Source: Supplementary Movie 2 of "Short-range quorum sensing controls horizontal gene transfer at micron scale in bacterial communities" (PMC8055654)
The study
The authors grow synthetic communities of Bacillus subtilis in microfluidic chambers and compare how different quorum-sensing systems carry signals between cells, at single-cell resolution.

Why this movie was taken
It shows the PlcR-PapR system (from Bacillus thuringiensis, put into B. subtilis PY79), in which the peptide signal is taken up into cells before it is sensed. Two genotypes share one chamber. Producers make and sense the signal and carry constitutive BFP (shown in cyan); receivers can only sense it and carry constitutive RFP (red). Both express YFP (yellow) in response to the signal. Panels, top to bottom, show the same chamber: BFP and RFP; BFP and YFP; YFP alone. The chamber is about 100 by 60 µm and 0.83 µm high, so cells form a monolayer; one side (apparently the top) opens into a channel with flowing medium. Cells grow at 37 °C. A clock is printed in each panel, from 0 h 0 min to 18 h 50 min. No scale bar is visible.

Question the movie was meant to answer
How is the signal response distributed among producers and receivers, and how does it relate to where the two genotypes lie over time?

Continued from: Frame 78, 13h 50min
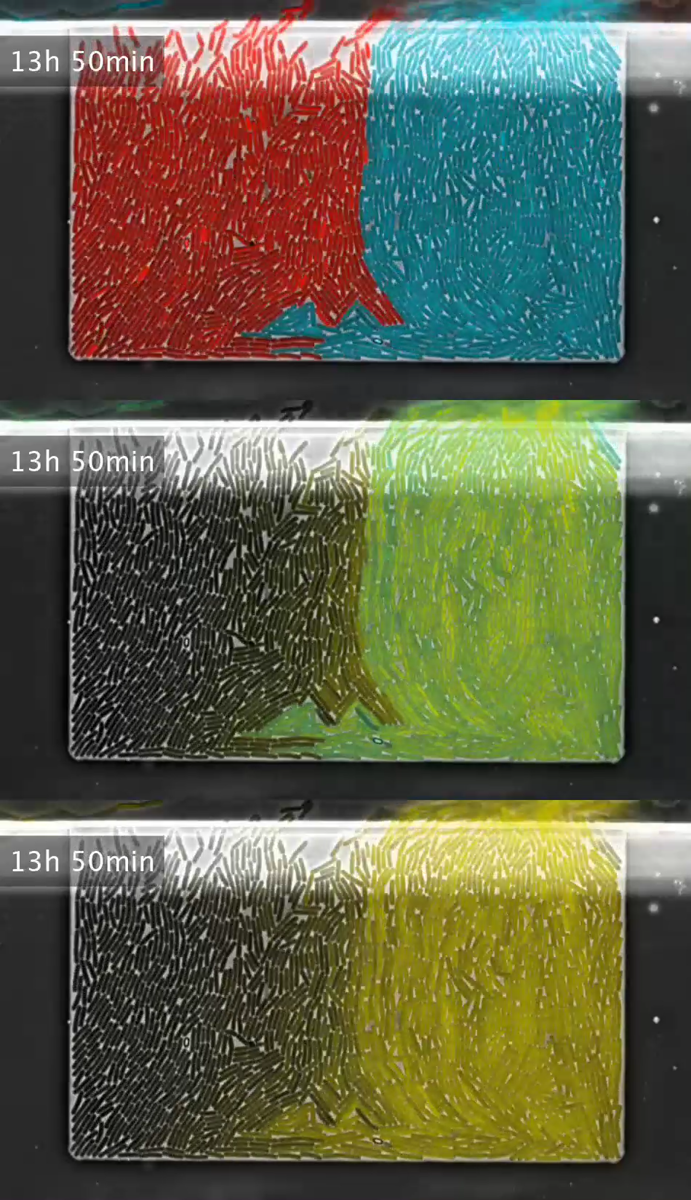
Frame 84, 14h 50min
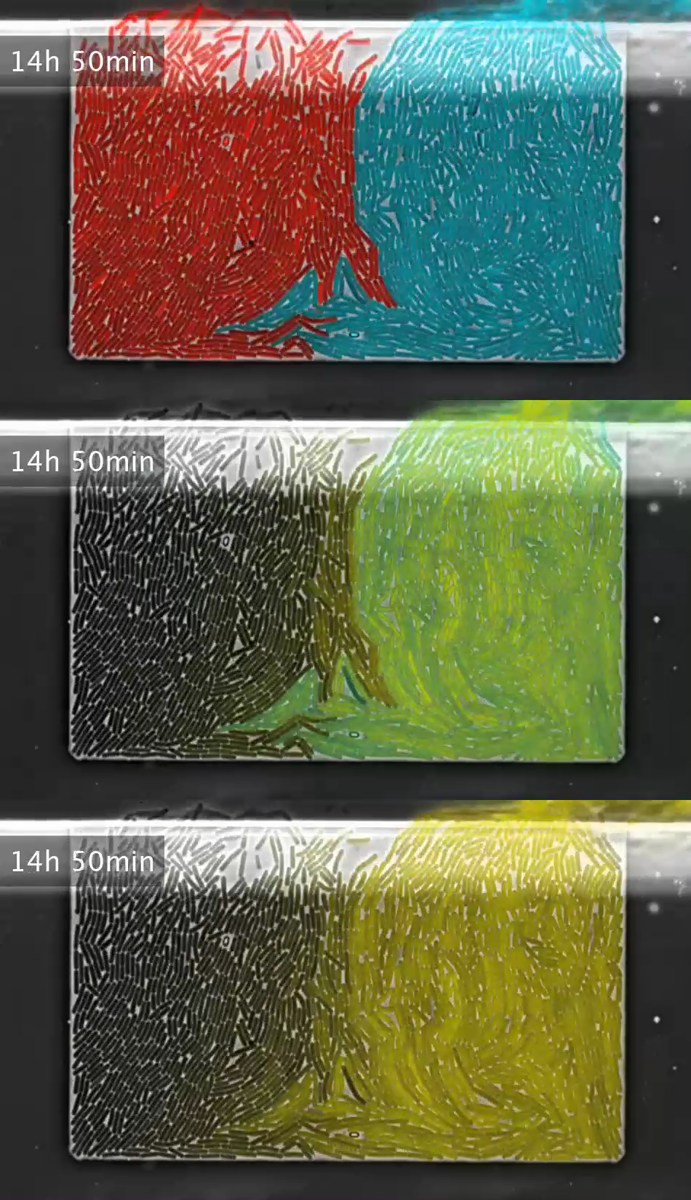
Growth at the closed end is carrying the receiver prongs outward while producers drive between and beneath them. Over about an hour by the clock's rounding, the producer peak between the prongs rises roughly 8 µm, both prong tips retreat 3–4 µm, and the wedge tip gains about 7 µm. The thin receiver file near the back wall buckles into a kink, as expected when confined rods grow against end-on resistance.

One YFP-poor producer is the most telling cell. It stays in the peak all hour and lengthens from roughly 5 to 7 µm without dividing. It keeps most of its BFP, yet its YFP is less than half that of neighbouring producers and below that of the receivers beside it. Those responding neighbours suggest PapR is available there, so its weak response is probably a long-lived cell state specific to the signalling pathway or its reporter, rather than growth arrest or a general loss of expression.

The prongs stay YFP-positive but below most producers. They lead into a YFP-positive receiver band along the front, while receivers deeper in the block remain dark, so the added contact has not extended PapR's reach.

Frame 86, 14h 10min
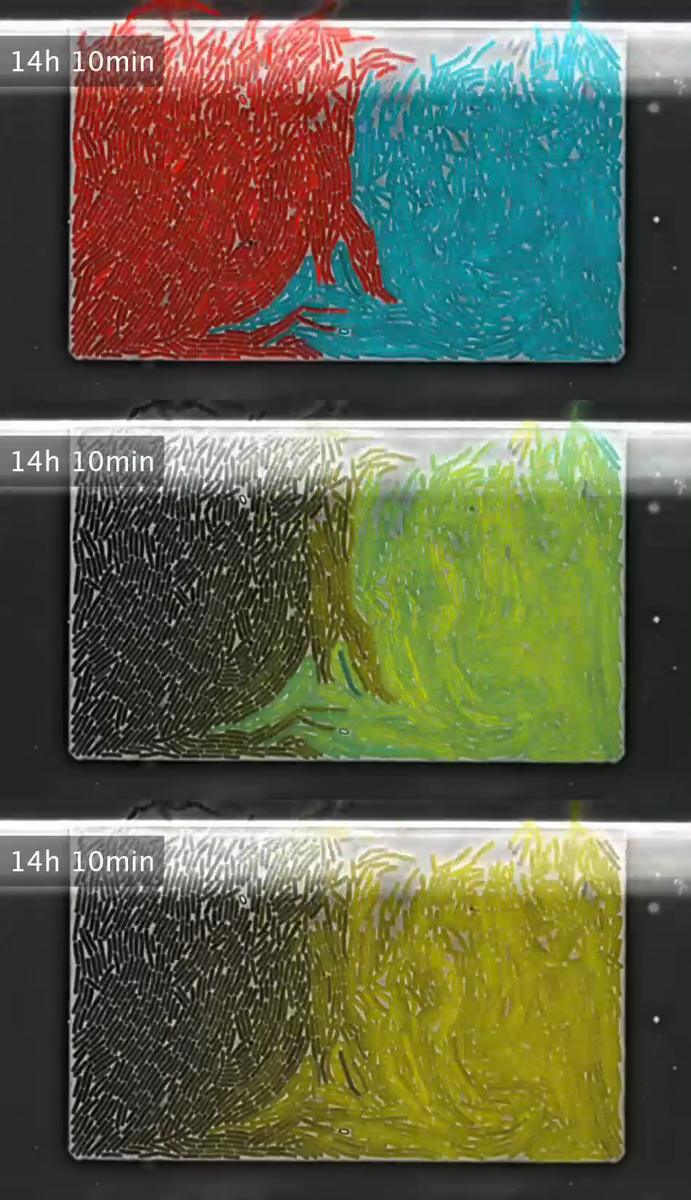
The packed producers release another overhang at the mouth while signalling inside barely changes. The clock's rounding makes this about 20 minutes, and the loss falls within the last ten. Most of the crowd trailing into the channel has gone, leaving a ragged edge, a shallow clearing beside the front and looser packing below it; a few cells still trail from the far corner. YFP-positive receivers bend into the clearing. The producers now look smeared while receivers stay sharp, so the block was probably still shifting during imaging; I would not read its YFP differences as biology.

The RFP-positive, phase-bright oval among the receivers, a probable spore carried passively, moves from roughly 40 to 47 µm from the back wall. So short a track gives only a rough doubling time, 70–90 minutes, but it fits steady growth of the cells around it.

The prongs ride 1–3 µm outward, and the YFP-poor producer stays between them, undivided and still dim. Receiver YFP keeps its reach, although existing YFP would persist over so short a time.

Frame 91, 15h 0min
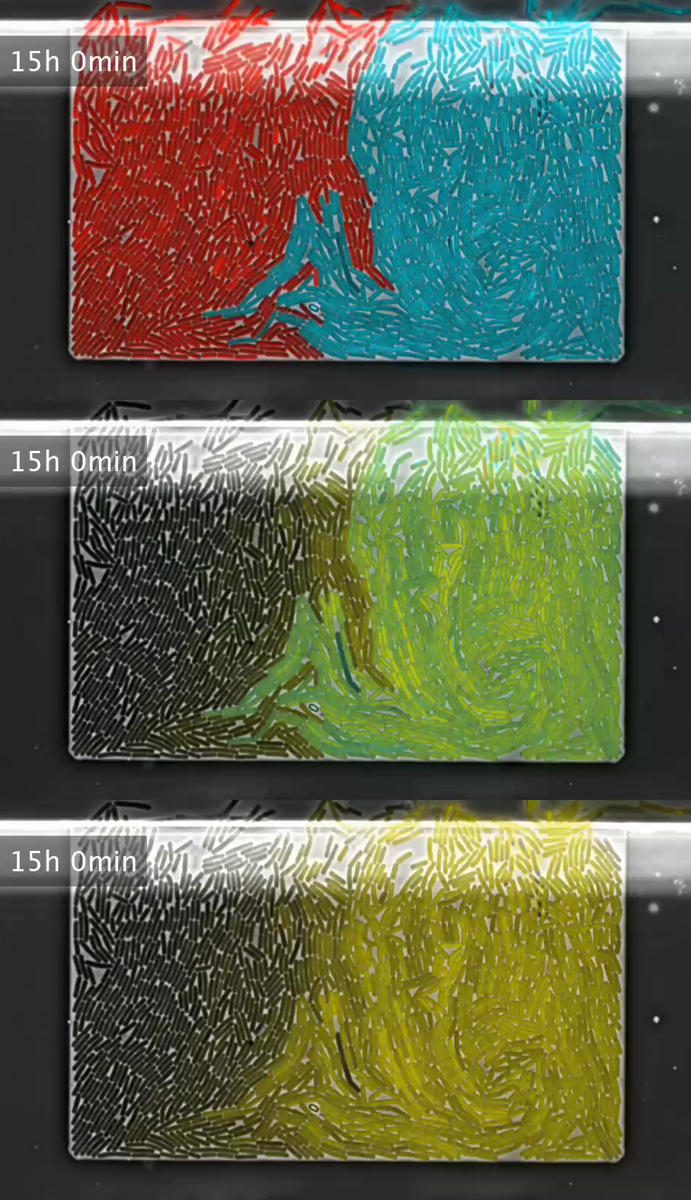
Growth carries the producer peak outward and nearly erases the receiver prong nearer the receiver block. In about 50 minutes the peak rises from roughly 20 to 30 µm off the back wall, fitting a doubling time near 85 minutes. That prong's tip retreats about 11 µm and shrinks to a sliver, while the other retreats only about 2 µm. A phase-bright, dark-rimmed oval in the wedge, probably a spore, moves outward and about 5 µm toward the receivers, showing that producers there also push sideways. The wedge lifts and splits into strands with receivers between, probably by buckling.

The YFP-poor producer elongates by roughly a third, to about 12 µm, three or four times the length of its neighbours, and stays dim. It grows without dividing, so it is becoming a filament, and its weak response outlasts considerable growth, which strengthens the case for a persistent cell state.

Receivers beside the peak and strands remain YFP-positive but below most producers. On the peak's outer flank their response fades within about 16 µm instead of about 25 µm: the front has advanced, but the edge of the responding zone has hardly moved. Producers, sharply imaged again, retain bright and dim files, curl into a swirl near the closed end, and have refilled the mouth.

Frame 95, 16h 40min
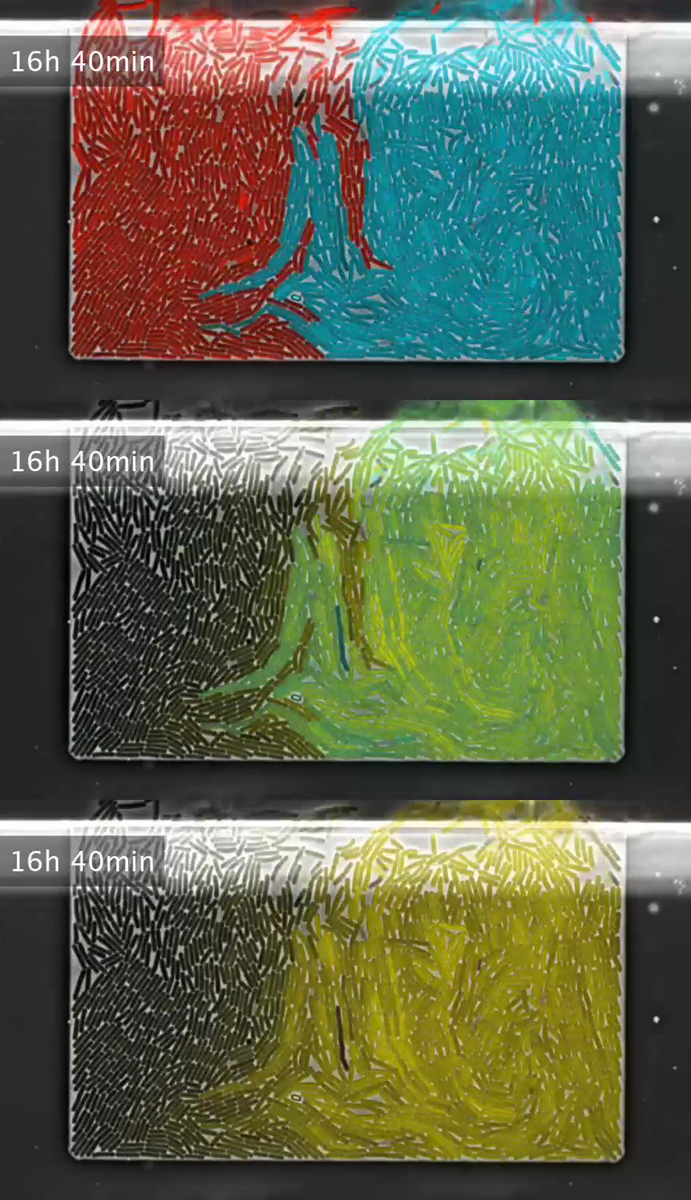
Growth carries the producer peak nearly to the mouth, pinching receivers between it and the main producer block. In about 40 minutes, by the clock's rounding, the peak rises from roughly 30 to 43 µm off the back wall, fitting a doubling time near 75–80 minutes. The remaining receiver prong thins to two or three cells across in places, and its tip retreats about 4 µm.

Receivers in this prong, with producers on both sides, stay clearly YFP-positive yet dimmer than most producers. The peak displaces the front about 10 µm into the outer receiver territory, but the far edge of the responding zone stays put, so the response along that flank now fades within about 13 µm. A single-sided, thin source probably supplies less PapR, although receivers newly near it may also not have had time to respond.

The filamentous YFP-poor producer moves outward about 4 µm but barely elongates, so its growth is stalling near 12 µm; impaired physiology may explain its state. A YFP-bright cluster in the main block also advances only about 3 µm, while producers heap up at the mouth; jamming there may slow outflow.

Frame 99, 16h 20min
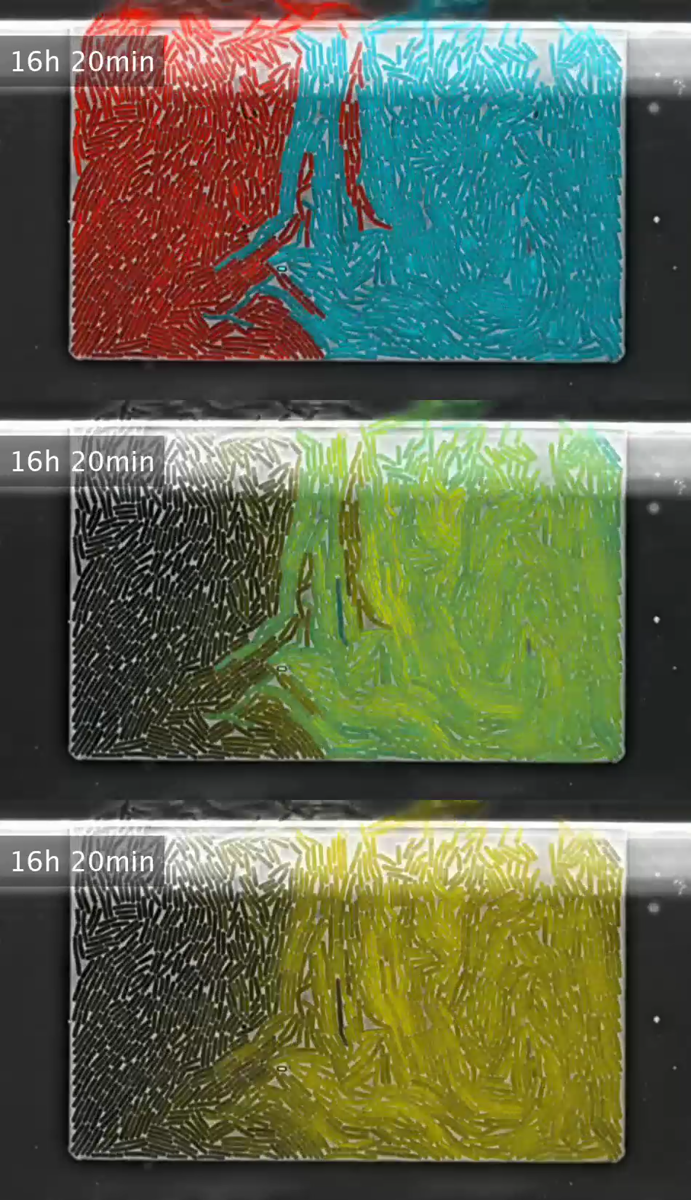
Growth has driven the producer peak through the mouth, severing the neighbouring receivers from their block. In about 40 minutes the peak rises from roughly 43 µm off the back wall to the opening, fitting a doubling time near 80 minutes. The cut-off receivers form a strand one to three cells wide; its inner end retreats about 7 µm, so without cells at the back to refill it, it will probably wash out.

These receivers, now flanked by producers almost throughout, stay YFP-positive yet dimmer than most producers. Geometry alone still cannot equalise the genotypes. In the main receiver block the response beside the peak fades within 12–16 µm, about half the distance seen beside a full producer block. The peak is only a few cells wide there, so a smaller supply of PapR is a likely reason, with slow adjustment of the receivers another.

The filamentous, YFP-poor producer stays near 12 µm long and slips about 3 µm behind the strand beside it. Its earlier elongation has apparently stalled, so impaired physiology is again likely. Little growth means little dilution, so its dimness suggests scant YFP synthesis.

The overhang cleared early, and the YFP-bright cluster then advanced about 6 µm, twice its previous gain, consistent with jamming having slowed it.

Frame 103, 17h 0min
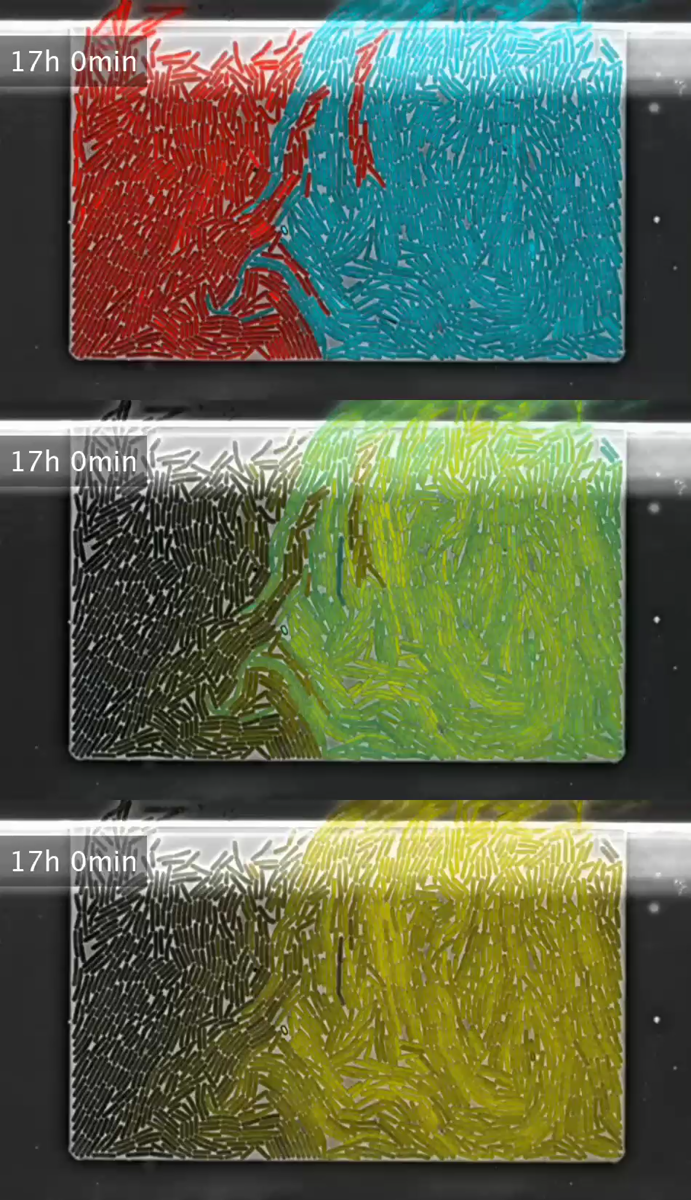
Growth is washing out both intruding strands while the receivers regain ground behind the front. Over about 40 minutes, the inner end of the cut-off receiver strand retreats about 7 µm, as I expected. A second file of receivers, still fed from their block, advances about 12 µm toward the mouth. It has separated the outermost producer strand from the producers behind it, so that strand probably will wash out too. At the back wall, the front scarcely moves. The phase-bright, dark-rimmed oval, a probable spore that only rides the flow, rises from about 17 to 24 µm off the wall, implying a doubling time near 80 minutes.

The advancing receivers stay weakly YFP-positive despite producers on both sides. The thin producer strand also looks YFP-poorer than the main block; PapR loss to receivers may contribute, but bright producers beside the cut-off receivers keep inherited state plausible.

The dim filament is carried outward about 7 µm without lengthening or brightening, which supports stalled growth.

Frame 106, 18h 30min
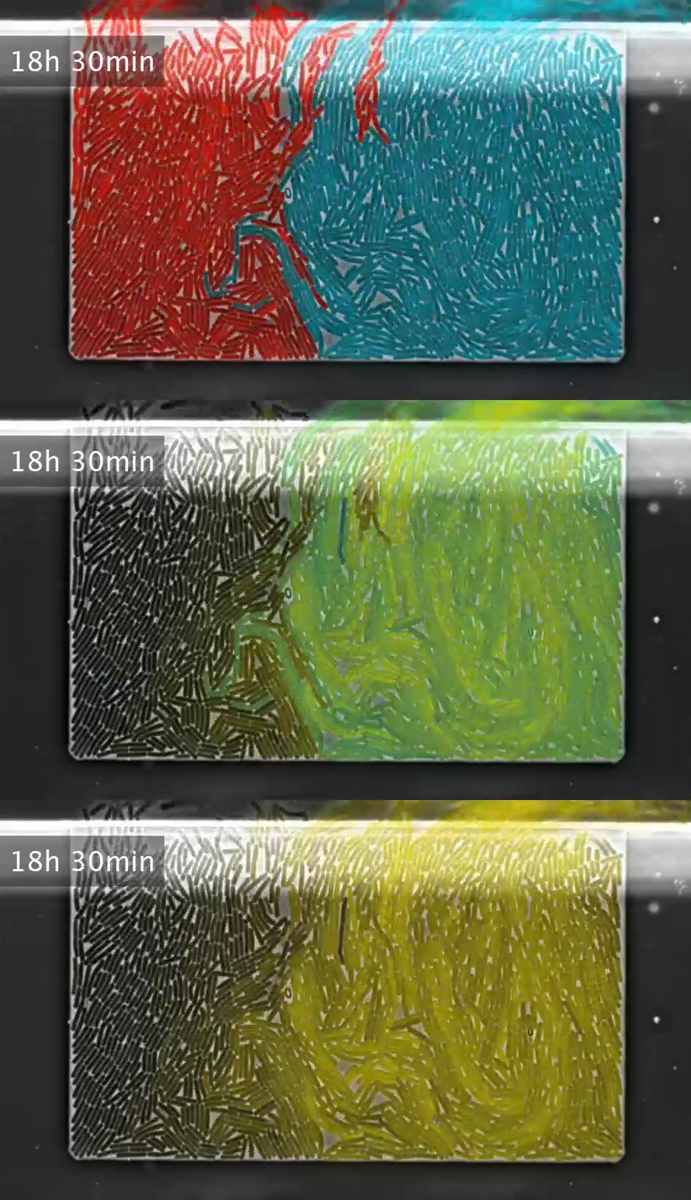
Growth is flushing the intruding strands, and receivers reclaim the front behind them. The clock's rounding makes this about 30 minutes. The inner end of the outermost producer strand retreats roughly 17 µm, leaving only a remnant near the mouth, while the receiver file behind it now reaches the opening. The cut-off receivers retreat about 8 µm more. Both strands lack cells at the back to refill them, so this supports the washout I predicted. The probable spore moves from about 24 to 31 µm off the wall, again implying a doubling time near 80 minutes.

Deeper in, the producer wedge arches about 7 µm outward and its thin tip breaks into separate files, probably because growing receivers push between them. Its base at the wall hardly moves, so it may continue to be fed.

Receivers around these fragments remain weakly YFP-positive, and the gradient reaches no farther. Producers' BFP dims by about a fifth while YFP scarcely changes and receivers' RFP holds; because BFP is constitutive, this is probably an imaging change and not a signal response. The dim filament rides outward about 7 µm, still near 12 µm long and YFP-poor, consistent with stalled growth.

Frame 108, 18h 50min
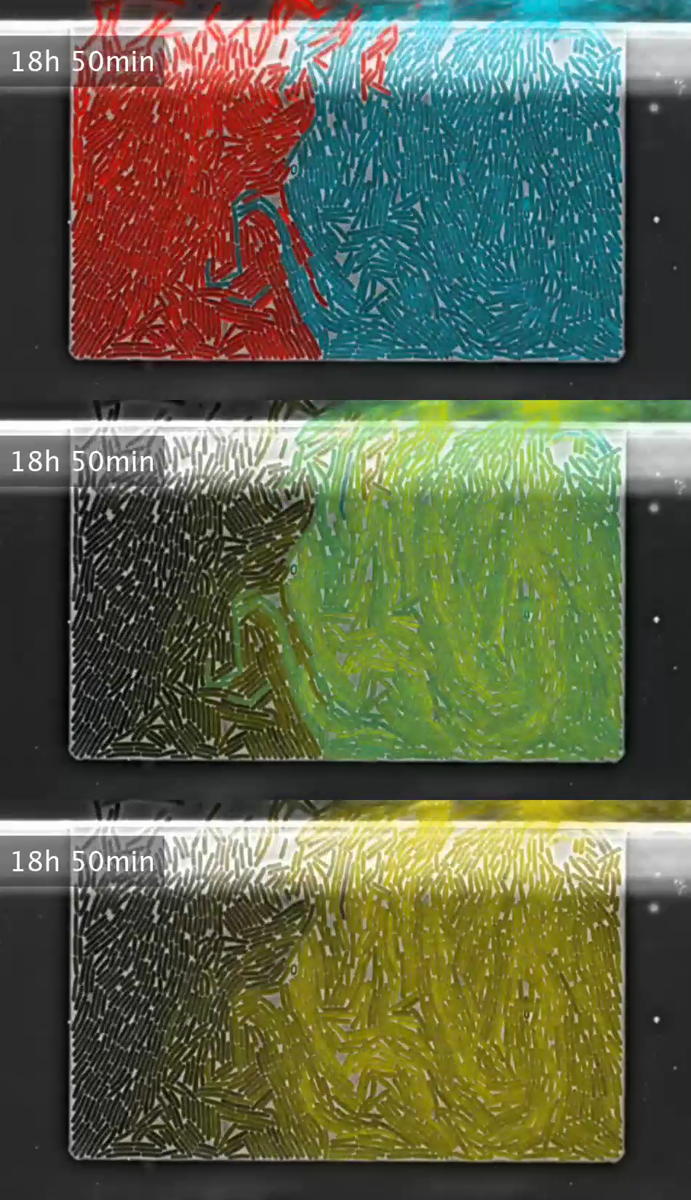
Growth nearly completes the removal of the intruders while the receiver block closes up behind them. In 20 minutes the outermost producer strand dwindles to a few cells at the mouth, and receivers behind it broaden into a blunt bulge against the main producer block. The cut-off receivers lose another 8 µm or so at their inner end, as expected for files with no cells at the back to refill them. The dim filament has been carried into the mouth, still YFP-poor.

Deeper in, the producer wedge arches about 4 µm farther out, but its base stays at the wall, so it can probably keep feeding the files ahead.

Receivers in the bulge and beneath the wedge are weakly YFP-positive, and those farther away remain dark. The response fades within about 15–20 µm of the producers, somewhat less than at the start. After nearly 18 hours of growth and rearrangement it still lies beside the current front, supporting short-range PapR signalling limited by uptake, although flow and strain differences may contribute.

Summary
Producers make PapR; cells of both genotypes import it, and inside PapR activates PlcR and the YFP reporter. Importing cells thus remove signal, and flow probably removes more. From 0 h nearly all producers were YFP-positive, while receiver YFP faded over roughly 25 µm. Growth, with an estimated doubling time of 70–85 min, renewed the monolayer, and clumps were lost at the mouth (for example 8 h 40 min). The pattern persisted, so supply and loss were probably close to balanced, though receivers nearest the front brightened by roughly 40% between 2 h 50 min and 8 h 30 min.

The front stayed nearly straight until about 8 h 30 min. Producers then extended along the back wall, forming a folded wedge by 13 h 50 min and a peak nearly at the mouth by 16 h 40 min, before detached strands washed out by 18 h 50 min. Producers' share of the chamber rose from about 47% to 59%. The receivers' response shifted less than the front, so it ended within 15–20 µm of producers. Frames are ten minutes apart, and the printed clock rounds hours up from 30 minutes, so every time above except 0 h reads an hour late; the movie lasts 17 h 50 min.

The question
Partly answered. The distribution is clear: producers respond strongly almost everywhere, whereas receivers respond weakly and only near producers (0 h, 8 h 30 min). When the genotypes interdigitated (13 h 50 min, 16 h 40 min), receivers with producers on both sides responded yet stayed dimmer than most producers. Beside the thin producer peak (16 h 40 min) the response faded within about 13 µm, its far edge barely moving although the front had. Signalling is therefore short-range and depends on how many producers are near.

The study's other movies help. With the non-absorbing ComQXP system, receivers beside producers match them and respond over at least 60 µm; with the absorbing RapP-PhrP system, they match producers but only within about 8 µm. This supports uptake as the limit on range, and strong receivers at contact elsewhere suggest that their dimness here is specific to this system or these strains. In B. subtilis, Opp actively imports a related peptide, PhrA, into the cell (PMC7055314). Washout, self-sensing and strain differences in reporter or receptor remain possible, and PapR itself is not visible.

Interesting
Producers in thin strands among receivers stay YFP-positive while adjacent receivers remain dimmer (16 h 40 min, 18 h 50 min). They may recapture their own PapR. The contrast is certain, the cause is not. Give both strains saturating synthetic PapR to compare their maximum responses, swap the fluorophores, and lower permease levels.

One producer kept most of its BFP but stayed YFP-poor beside responding cells for several hours; it grew into an undivided filament, then stalled at about 12 µm. Impaired physiology or a long-lived off state could explain it; I am confident of the dimness, unsure of the cause. Another BFP-rich, YFP-poor producer developed a phase-bright, dark-rimmed oval and stopped growing (10 h 10 min), probably a spore, so some dim cells may simply have changed programme. Track lineages with a second PlcR-independent reporter and a sporulation reporter, and add PapR.

Cells at the closed end seem to decide which genotype persists: strands cut off from it washed out, whereas those still fed from it refilled the files ahead. I am fairly confident about washout, less so that producers have any advantage, since this is one chamber. Repeat with signalling-null and colour-swapped strains.

